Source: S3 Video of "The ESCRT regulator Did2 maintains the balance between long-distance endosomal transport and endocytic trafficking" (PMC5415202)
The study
The authors work with the fungus Ustilago maydis, whose hyphae grow in a highly polarised way. Early endosomes in these hyphae serve in endocytosis and also carry cargo over long distances along microtubules, driven by motor proteins. The authors delete did2, which encodes a regulator of the ESCRT membrane-remodelling machinery, and study membrane trafficking and hyphal growth.

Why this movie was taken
To look at an early endosome marker with and without Did2. Two living hyphae are shown, about 6 h after filamentous growth was induced: top, wild-type did2 allele (label "wt"); bottom, did2 deletion (label "did2Δ"). Both express Rab5aG, the small GTPase Rab5a fused to Gfp, which marks early endosomes. The display appears inverted, so dark means more fluorescence. Exposure 150 ms; the printed clock runs from 0 to 21.927 s, about 0.15 s per frame. Scale bars 10 µm. Hyphal tips and other structures are not labelled in the frames.

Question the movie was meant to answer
How do Rab5a-Gfp signals move and distribute in each hypha, and does this differ between the two genotypes?

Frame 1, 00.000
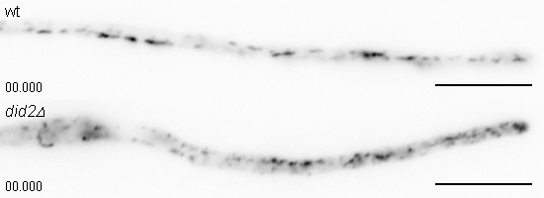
Each hypha is a long cell that supplies its growing tip by long-range traffic, and Rab5a-Gfp marks the early endosomes that do much of that work. From other work in *U. maydis*, kinesin-3 carries these endosomes toward microtubule plus ends and dynein carries them back, so they shuttle along most of the hypha with cargo such as mRNAs and ribosomes. ESCRT proteins act on the same membranes, sorting receptors into internal vesicles as endosomes mature. In other fungi, Did2 helps recruit the ATPase Vps4, which recycles ESCRT-III. The deletion therefore tests whether faulty maturation alters the endosomes' identity or their ability to move.

The wild-type hypha holds its Rab5a in short streaks strung along a narrow line, as expected for endosomes on microtubule tracks. Some streaks are about 2 µm long, too long for one endosome blurred during 150 ms at typical speeds, so they are probably several in a row.

The did2Δ hypha already looks different: many small puncta spread across its width, with hazier signal between them and a dense patch at the tapered end, probably the tip. In its wider part, Rab5a outlines a curved, ring-like membrane, perhaps a swollen endosome or vacuole. One frame cannot show which signals move.

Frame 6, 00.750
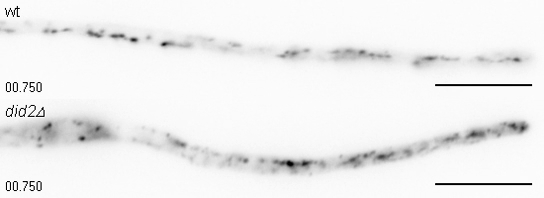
Wild-type endosomes redistribute within less than a second, too directionally for diffusion and as expected for motor-driven transport. A dense group in the tip half of the hypha, about 2 µm long at first, loosens into a row of separate puncta several micrometres long: most shift rearward by about a micron while a few run toward the right-hand end, presumably the tip. This supports the idea that long streaks hold several endosomes, probably sharing a track or bundle and separating as they travel at different speeds or in different directions.

The did2Δ hypha has not lost motility: spots along its middle rearrange, and several merge visually into one dense signal, through clustering or overlap. Others barely shift, including one punctum nearer the tip that stays in place for most of the interval and another at the front of the wider part. Its haze and Rab5a-rich tip persist.

The curved membrane in the wider part breaks into short pieces, so the outline itself was probably a flexible tubule or chain of endosomes, or moved out of focus. A larger organelle could still lie behind it.

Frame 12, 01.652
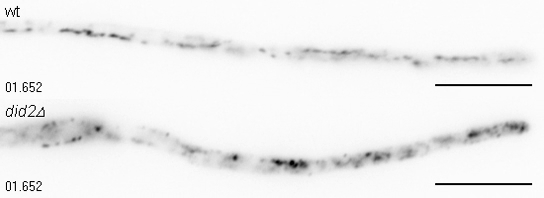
Wild-type endosomes are travelling both ways through the same stretch of hypha, as expected if kinesin-3 and dynein work on shared tracks. In the rear half, a faint punctum runs about 1 µm away from the presumed tip in 0.6 s, joining a group of streaks, while another leaves that group in the opposite direction. Both move at roughly 2 µm/s. The separate streaks extend into a nearly continuous line, so endosomes spread along the track instead of pooling. One signal nearer the tip barely moves, so pausing is not unique to the mutant.

In did2Δ, directed transport is working: behind the mid-hypha cluster, one punctum runs steadily rearward, a little over 1 µm in 0.9 s, while another moves tipward toward it. Both are slower than most wild-type runs. In the wider part, one punctum closes on a nearly stationary neighbour until they become indistinguishable, and a dense spot gives way to a row of small ones. The mid-hypha cluster stays in place but resolves into several puncta, favouring clustering or overlap over fusion. The Rab5a-rich tip persists.

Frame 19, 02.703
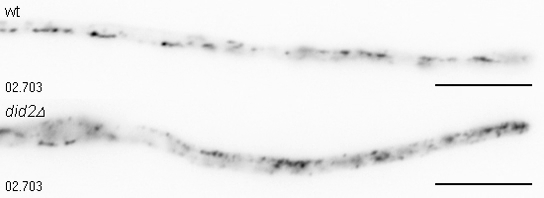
Wild-type endosomes keep sorting by direction. The long rear chain splits: one set runs away from the presumed tip, its leading end covering roughly 2.5 µm in a second, while a dense signal beside it shifts only about 0.5 µm the other way. Several microns of nearly empty track open between this signal and the next group, which also gathers at its rear end. Endosomes moving at different speeds, or pausing on shared tracks, would produce such brief bunching. Nearer the tip, a row of streaks advances tipward and gathers 3-4 µm behind the end, leaving mostly haze beyond it, so tip-bound traffic seems to halt short of the apex here.

In did2Δ, motors can still drive directed runs: an elongated signal enters from the rear and extends about 1.5 µm within 0.6 s. Mid-hypha, the rearward-running punctum covers another 1.4 µm in a second and meets the tipward-moving one, so two-way traffic survives. The central cluster and the punctum at the front of the wide part dim in place, while the tip stays rich in Rab5a. In this hypha the loss of Did2 alters how Rab5a is distributed without abolishing movement.

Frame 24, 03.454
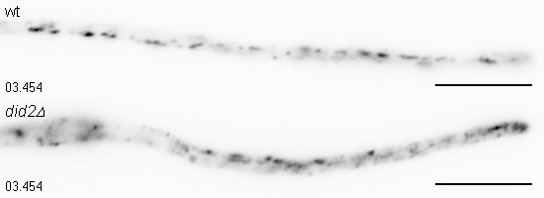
Wild-type traffic refills stretches of track soon after clearing them, so gaps are transient. At the rear, a small punctum runs about 1.7 µm toward the presumed tip in 0.6 s, nearly 3 µm/s, and joins the chain that had been moving away from it. Opposing endosomes converge there as the chain compacts. Just ahead, the dense signal that had crept tipward now creeps back rearward by about 0.5 µm, and its trailing streak breaks into separate puncta. Further forward, another group sends endosomes rearward while neighbouring puncta spread out, re-covering part of the empty stretch. This fits two-way motor transport with brief pauses.

In did2Δ, the elongated signal that entered from the rear condenses into a compact spot instead of running on through the wider part, probably because its endosomes bunched or slowed. Mid-hypha, the cluster loosens into a row and a carrier leaves its front, running tipward at about 2 µm/s. Behind the cluster, a punctum keeps running rearward while the row beside it spreads over about 2 µm, so motors remain engaged. The Rab5a-rich tip changes little, suggesting a pool that is retained or replaced as fast as it leaves.

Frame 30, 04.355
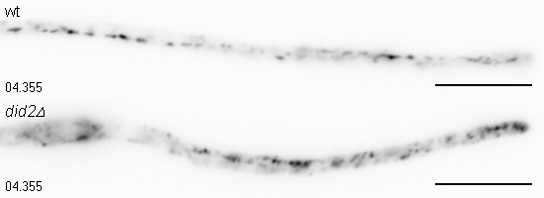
Wild-type endosomes on both sides of a stretch of track are moving in opposite directions, and dense signals form where they meet. The rearmost group travels about 2 µm away from the presumed tip in 0.9 s. Behind it, a compact spot unravels into a row spreading both ways, then a new dense spot appears within that row, probably where opposing endosomes overlap. Further forward, two puncta join, advance about 1 µm and meet a rearward-moving group. Such signals therefore look like traffic encounters rather than lasting fusions. Near the tip, a compact signal spreads into a fine row.

In did2Δ, running and parked membranes now sit side by side. The carrier that left the mid-hypha cluster keeps moving tipward at about 2 µm/s. The punctum that had been running rearward instead stops at about 3.6 s and then holds its place to within about 0.2 µm while neighbours string out beside it. The punctum at the front of the wide part also holds position almost throughout. The spot that entered from the rear fades into haze, by dispersal or defocus. A curved outline is visible again around a pale region, so Rab5a may border a vacuole or nucleus.

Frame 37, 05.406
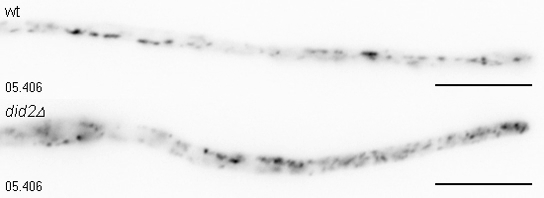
Wild-type motors separate neighbouring endosomes that head opposite ways. In the tip half, one punctum runs steadily toward the presumed tip, about 3 µm in 1.05 s, passing a faint patch that only creeps rearward. Meanwhile the dense group behind it travels about 2.3 µm away from the tip, first stretching into a streak roughly 3 µm long, then compacting to about 1 µm while still moving. A dense signal can therefore travel as a convoy, so such signals are not only meeting points of opposing traffic. Leading members probably slow and trailing ones catch up. At the rear, a punctum leaves the field and the chain separates into two groups with a short gap.

In did2Δ, the punctum that stopped at about 3.6 s stays parked through this whole interval, by now nearly 2 s, while a group a few microns ahead of it moves about 1 µm rearward. A parked endosome therefore does not block its neighbours. The mid-hypha cluster spreads into a row, a gap opens behind it, and the front punctum in the wide part remains nearly fixed. Rab5a stays concentrated at the tip but thins just behind it, so that pool is at least partly mobile, unless some membranes left focus.

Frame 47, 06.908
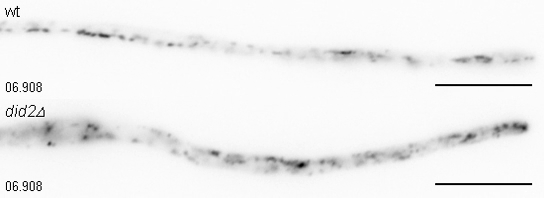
Wild-type endosomes crowd where streams cross. In the tip half, the dense convoy loosens into a row within about 0.45 s, its members continuing rearward at about 2 µm/s. By 6.157 s a new dense group lies roughly 2 µm farther rearward, where a nearly still punctum already sat and where a tipward-moving endosome also arrives. The group then stays put for about 0.75 s, so arrivals from both sides probably overlap and pause there. Nearer the tip, scattered puncta gather into a streak as a gap opens behind them. At the rear, endosomes string out to refill the gap between the two groups.

In did2Δ, the punctum parked since about 3.6 s loses its place after roughly 2 s, so parking is reversible unless it left focus. The group ahead of it moves rearward, condenses into a dense spot and then spreads out, while another dense spot builds about 8 µm ahead, in the recurring mid-hypha cluster, and persists. In the wide part, Rab5a briefly forms a line about 2 µm long across the cell, then separates into puncta. It probably follows the border of a vacuole or nucleus, as a tubule or aligned endosomes. The tip remains Rab5a-rich.

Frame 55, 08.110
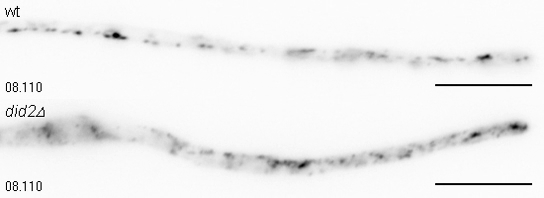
Wild-type endosomes bunch at two places on the track, then hold still. At the rear, the roughly 3.5 µm chain packs into one very dense spot about 1 µm across within about 0.75 s. Its leading part creeps only about 1 µm toward the presumed tip and stops, while trailing endosomes catch up and join it and one punctum backs away. This looks like traffic piling up behind paused members, perhaps at a shared track site, although fusion cannot be excluded until the spot separates. A few microns behind the tip, a streak likewise condenses and stays put, while puncta refill the gap behind it within about half a second. The group that had paused between them strings out and moves on rearward at 2-3 µm/s, so that stop was temporary.

In did2Δ, the dense mid-hypha spot holds its place throughout as puncta line up behind it, so stationary and mobile Rab5a membranes coexist. In the wider part, one punctum holds still for about a second, then it and its neighbours blur into haze without visible runs, perhaps by defocus. The tip stays Rab5a-rich.

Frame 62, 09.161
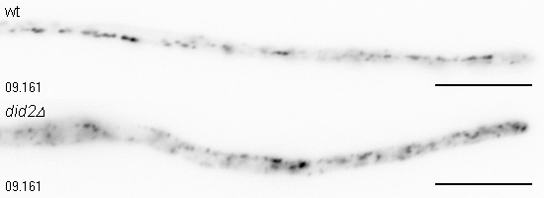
Wild-type endosomes now leave the rear pile-up, so it was a temporary stop and probably not a fusion. The dense spot holds for about 0.45 s, then unpacks into a row about 5 µm long. Its brightest part separates into at least two puncta that move roughly 1.3 µm toward the presumed tip in the last 0.45 s, about 3 µm/s, while the others trail behind. The group that strung out rearward compacts in mid-hypha while travelling about 2 µm further the same way, again like a convoy. Near the tip, the paused signal lengthens mainly rearward, as if members leave one after another.

In did2Δ, the dense mid-hypha spot stays put, though another dense punctum now stands out about 2 µm behind it. Further back, a smaller punctum runs about 1.4 µm tipward in 0.9 s, so transport continues beside the fixed cluster. Nearer the tip, a punctum holds still for about 0.75 s before fading, and the dense tip patch breaks into several puncta, so that pool is probably a cluster of separate endosomes that can rearrange. In the wider part, puncta sharpen out of haze, favouring defocus for their earlier blurring.

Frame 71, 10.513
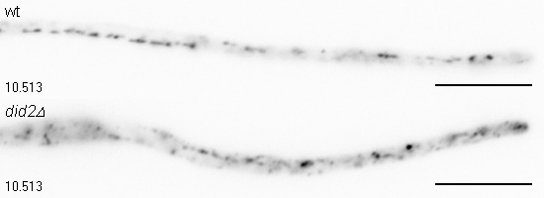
Wild-type motors finish clearing the rear pile-up, again arguing against a lasting fusion. The dense leading spot creeps about 1 µm toward the presumed tip over the first 0.75 s, then opens into a row about 6 µm long, its front perhaps including endosomes already there. Ahead, the mid-hypha convoy thins as it travels about 3 µm farther rearward at roughly 2 µm/s; followed back, this stream has covered more than 10 µm in about 5 s. A third group also heads rearward but slows and compacts, as expected when trailing endosomes catch up with paused leaders. The paused streak near the tip resolves into two puncta, the front one at a site occupied since about 7 s.

In did2Δ, two carriers make directed runs at wild-type-like speed. One dense mid-hypha punctum runs rearward nearly 3 µm at about 2 µm/s, shedding signal. In the wider part, another passes the site of the front punctum and runs on tipward, about 2.6 µm in 1.2 s, into the narrower hypha. The neighbouring dense mid-hypha spot stays fixed, and another builds in place nearer the tip. Motors clearly work; probably the mutant holds more Rab5a on clustered or poorly engaged membranes.

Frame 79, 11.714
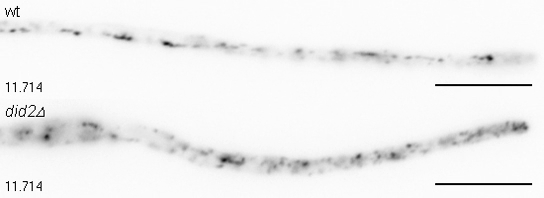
Wild-type endosomes again sort themselves from a long row into separate groups. The rear chain first strings out as fairly even puncta, then within the last 0.6 s gathers into dense bunches a few microns apart. Its leading end now lies 1-2 µm farther from the presumed tip, so some forward members probably reversed or others replaced them. In the tip half, a dense group spreads rearward into a fainter row about 3 µm long. Nearer the tip, the rear of two puncta closes on its neighbour, which still occupies the site held since about 7 s, until they form one signal.

In did2Δ, endosomes also join and leave clusters. Mid-hypha, a punctum and its neighbours become an irregular patch spanning part of the cell's width. Its densest part moves about 2.5 µm rearward in 1.2 s, while its trailing edge stays put from about 11.1 s, so motile and paused membranes share it. Nearer the tip, a separate punctum runs about 1.5 µm rearward at nearly 2 µm/s. The two densest spots lose signal within 0.45 s, yet a fainter punctum remains at each site, so members probably leave, or lose focus, around a parked core.

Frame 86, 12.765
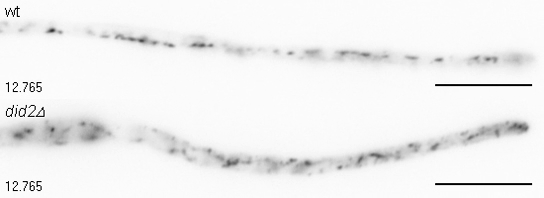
Wild-type motors pull a group apart and send its members opposite ways. At the rear, one punctum advances about 1 µm toward the presumed tip in 0.3 s, and others follow at 2-3 µm/s while a neighbour backs away at about 2 µm/s, opening a gap of roughly 3 µm. Just ahead, a dense group compacts to about 1 µm within 0.3 s, then unpacks into a row about 3 µm long. The joined signal near the tip also separates into puncta, so its members had probably overlapped rather than fused.

In did2Δ, long runs continue among parked membranes. The rearward punctum in the tip half covers another 2 µm in about a second, and a second carrier follows it, running about 2 µm rearward and brightening as it passes an occupied site. The densest part of the mid-hypha patch shifts about 1 µm tipward, then stops and fades. In the wider part, a short streak moves about 1 µm rearward in 0.45 s beside a punctum that stays fixed, while other puncta line the curved border. Motile and stationary Rab5a membranes thus coexist within a micron. The tip stays Rab5a-rich.

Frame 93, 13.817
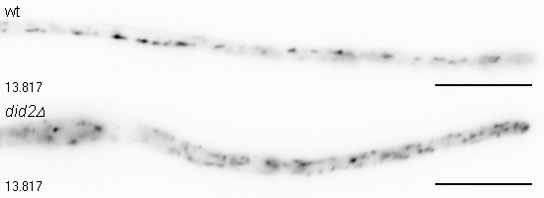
Wild-type motors split one rear endosome signal in two. The compact spot lengthens within about 0.3 s, then separates: one punctum moves about 2.5 µm toward the presumed tip by the end, while another backs away about 2 µm. Just ahead, rearward-moving endosomes meet others arriving from behind and pack into a very dense spot within about 0.3 s, again where opposing traffic overlaps. In the tip half, a row about 5 µm long thins into a few separate signals.

In did2Δ, the fixed punctum in the wider part sprouts a thin Rab5a line, over 1 µm long, across the cell at about 13.1-13.2 s. The line then shortens into a denser spot, so it may be a retracting tubule or briefly aligned endosomes. Tipward, one spot holds still for about 0.45 s before dimming. About 6 µm behind it, a dense spot forms where the second rearward carrier arrives, after another 2 µm at about 2 µm/s, and slows. A parked membrane and a running one therefore lie in the same stretch of hypha. The dense mid-hypha patch thins into a row, and the tip stays Rab5a-rich.

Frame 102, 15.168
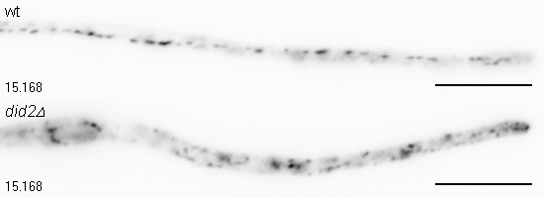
Wild-type motors carry a dense endosome group steadily rearward: the rear spot travels about 2.7 µm in 1.35 s, roughly 2 µm/s, then unpacks over the last 0.45 s into a row about 2-3 µm long, again like a convoy. Just ahead, separate streaks spread into a nearly continuous chain, so the earlier pile-up was temporary. A faint punctum leaves the chain's rear and runs at about 3 µm/s toward the departing convoy. The chain's densest point shifts from its rear to its front within 0.3 s, too fast for one carrier, so different members are probably bunching.

In did2Δ, Rab5a in the wider part traces a curved border around an oval region about 5 µm long, with a fixed punctum at its front. This makes a retracting tubule less likely than endosomes, or a tubule, lining a vacuole or nucleus. In the narrower hypha, the rearward carrier stretches and dims as it runs on by roughly 2 µm, so its whole run exceeds 5 µm. Two patches, several microns behind and ahead of it, build in place. Clusters therefore still assemble beside working transport, and the tip stays Rab5a-rich.

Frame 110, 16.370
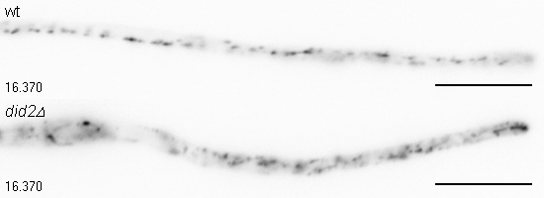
Wild-type motors spread bunched endosomes back along the track while a few pause. The rear row thins into well-separated puncta as two dense signals about 3 µm apart hold nearly still, the front one for about 0.9 s and the rear one for the last 0.45 s. Neighbours keep moving, so these pauses are probably local rather than a block of the whole track. Mid-hypha, a group extends rearward into a streak about 4 µm long, and nearer the tip puncta refill a gap within about 0.75 s.

In did2Δ, a dense mid-hypha punctum holds within about 0.2 µm for 0.75 s as it dims, then is lost by 16.220 s. Several microns behind it, an elongated signal moves about 1.4 µm tipward at nearly 2 µm/s, so working transport again passes close to paused Rab5a membranes. In the wider part, Rab5a draws out into a continuous arc along the oval border, then breaks into puncta, as aligned endosomes or a tubule might. The tip stays Rab5a-rich.

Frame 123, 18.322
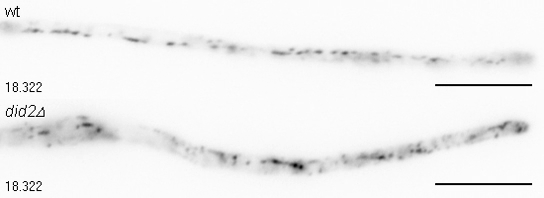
Wild-type motors disperse one mid-hypha endosome group while traffic elsewhere keeps opening and refilling gaps. The group compacts by 16.670 s, then strings out into a row about 5 µm long by 17.421 s. Ahead of it, endosomes arriving from the tip side at nearly 3 µm/s form a dense punctum that holds for about 0.3 s before the row extends further, to roughly 9 µm, so this is another brief stop within continuing traffic. At the rear, evenly spaced puncta separate into two groups with a gap of 3-4 µm between them, partly re-entered by a faint punctum at the end.

In did2Δ, the mid-hypha cluster site fills again: a dense spot builds from 17.421 s, stays within about 0.3 µm for 0.9 s, and is joined by a patch moving up from behind into a signal about 4 µm long. Some 8 µm tipward, another spot also stays put for over a second. A third, rearward, dims as a carrier leaves it and runs about 1.5 µm rearward. Parked sites therefore gain and lose motile endosomes. In the wider part, the oval outline breaks into short streaks, making a continuous coat around a vacuole or nucleus less likely than endosomes passing along its border. The tip stays Rab5a-rich.

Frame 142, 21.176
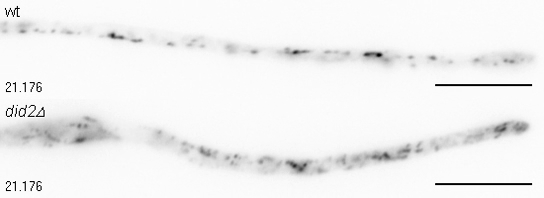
Wild-type motors form and clear dense endosome groups repeatedly, often at the same places. In the tip half, a very dense signal condenses by 19.224 s and has spread by 19.824 s, its bulk shifting about 1.5 µm tipward, before another forms within about 0.5 µm of the first spot by 21.176 s. Opposing streams crossing there could explain both signals, though a favoured pausing site is possible. Two groups farther back stay put for about 0.9 and 1.3 s while neighbours rearrange, so wild-type pauses again exceed a second.

In did2Δ, the dense mid-hypha spot holds within about 0.5 µm throughout, close to 4 s since it began building. It compacts as the patch behind it merges and clears, then dims into an irregular cluster, so its membranes probably engage poorly with transport but can still exchange. Nearer the tip, a carrier runs nearly 5 µm rearward at about 2 µm/s, passing through a hypha full of parked signals. In the wider part, two puncta about 1 µm apart barely move for about 1.5 s, then fade, and along the nearby border a streak advances about 2.4 µm tipward in 1.35 s, if it is one carrier. The tip stays Rab5a-rich.

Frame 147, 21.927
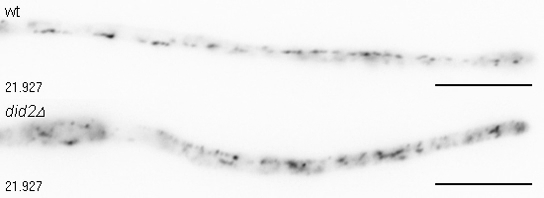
Wild-type motors again dissolve one endosome group while another stays put. The very dense signal in the tip half opens within about 0.3 s, and its row links with puncta behind it into a nearly continuous chain roughly 12 µm long. At the rear, a dense spot compacts and shifts only about 0.3 µm over 0.75 s while a tail extends rearward, probably as members leave. Behind it, small puncta cross in both directions, one running tipward at nearly 3 µm/s and another rearward at about 1.6 µm/s.

In did2Δ, the dense mid-hypha cluster remains in place about 4.5 s after it began building, as its surroundings thin. In the wider part, two puncta separate from about 0.6 to 1.5 µm, slowly for motor runs, along an oval border that has reappeared around a paler interior. A lasting organelle with endosomes along its edge now seems likely.

In these two hyphae, losing Did2 does not abolish directed runs, but they make up a smaller share of the Rab5a signal: far more of it sits in haze and in sites that barely move, whereas most wild-type signal travels. That is consistent with altered endosomal membranes or weaker motor engagement. The movie cannot establish the molecular cause.

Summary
Fungal hyphae use motor-driven early endosomes for long-range traffic. From other work in *U. maydis*, kinesin-3 and dynein move them in opposite directions along microtubules [PMC4148197]. Throughout the 22 s, wild-type endosomes shuttled both ways along a narrow line at about 2-3 µm/s, often over many microns: one rearward convoy can be followed for nearly 20 µm, from 5.4 to about 13.7 s. Groups bunched when members paused or met opposing traffic, then dispersed. One rear chain packed into a dense spot by 8.1 s and unpacked by 10.5 s. Pauses were usually brief, but a site 3-4 µm behind the tip stayed occupied from about 7 to 12 s.

The did2Δ hypha kept motile carriers, in both directions and at about 1.5-2 µm/s. The longest clear runs covered roughly 5-8 µm, for example rearward from about 9 to 11.7 s and from about 11.9 to 15.5 s. Much more of its Rab5a stayed put, in haze, puncta across the cell width and parked clusters, above all a mid-hypha one that dimmed and refilled at the same place. Some carriers stopped there or nearby, as at 3.6 s, while others passed. Rab5a also intermittently lined an oval region in the wider part (clearest at 15.2 s), probably a vacuole or nucleus.

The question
Rab5a-Gfp moves bidirectionally in both hyphae, but the balance between moving and parked signal differs clearly. Of the signal that can be followed as straight lines in space and time for 1.4-2.6 s, about a fifth is nearly stationary in wild type against roughly 60-80% in did2Δ; about 60% or more moves faster than 1.2 µm/s in wild type against under 20% in did2Δ. Directed runs at 10.513, 12.765 and 21.176 show that did2Δ motors still work, so the defect is in how much Rab5a is transported, and probably how far. Run length is the less certain part, because crowding and haze can hide the ends of mutant runs. A separate movie of the same study, with photoactivated Rab5a in other hyphae, points the same way: wild-type carriers run 15 µm or more, while did2Δ carriers mostly reverse or stall sooner. The did2Δ hypha is about twice as bright, but relative to its own shaft its tip is enriched no more than marginally beyond wild type, so tip accumulation is not a secure difference. Only one hypha per genotype is shown here, they differ in shape, and the molecular cause is not reported by this marker.

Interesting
First, the did2Δ mid-hypha cluster occupies nearly the same place, within about 2 µm, for most of the movie (00.000, 09.161, 18.322, 21.927), although its members change. Endosomes may dock at a fixed organelle or lack motors or adaptors. I am fairly sure it recurs, but unsure why. Co-imaging Rab5a with vacuole and motor or adaptor markers, plus photobleaching the cluster, would test this.

Second, did2Δ endosomes switch between running and parking: one ran over 4 µm rearward, then held still for about 2 s (3.6-5.7 s). Speeds during runs are only slightly below wild type, so motors may detach or be too few to sustain transport rather than being slow. This is a guess; imaging kinesin-3 or dynein on individual carriers, with counts of run lengths across many hyphae, would test it.

Third, the wild-type site behind the tip where endosomes gathered for about 5 s could be a turning point. From other work, endosomes often load dynein at apical microtubule plus ends before returning [PMC4148197]. Confidence is low, because neither microtubules nor dynein are labelled; kymographs with both would tell.

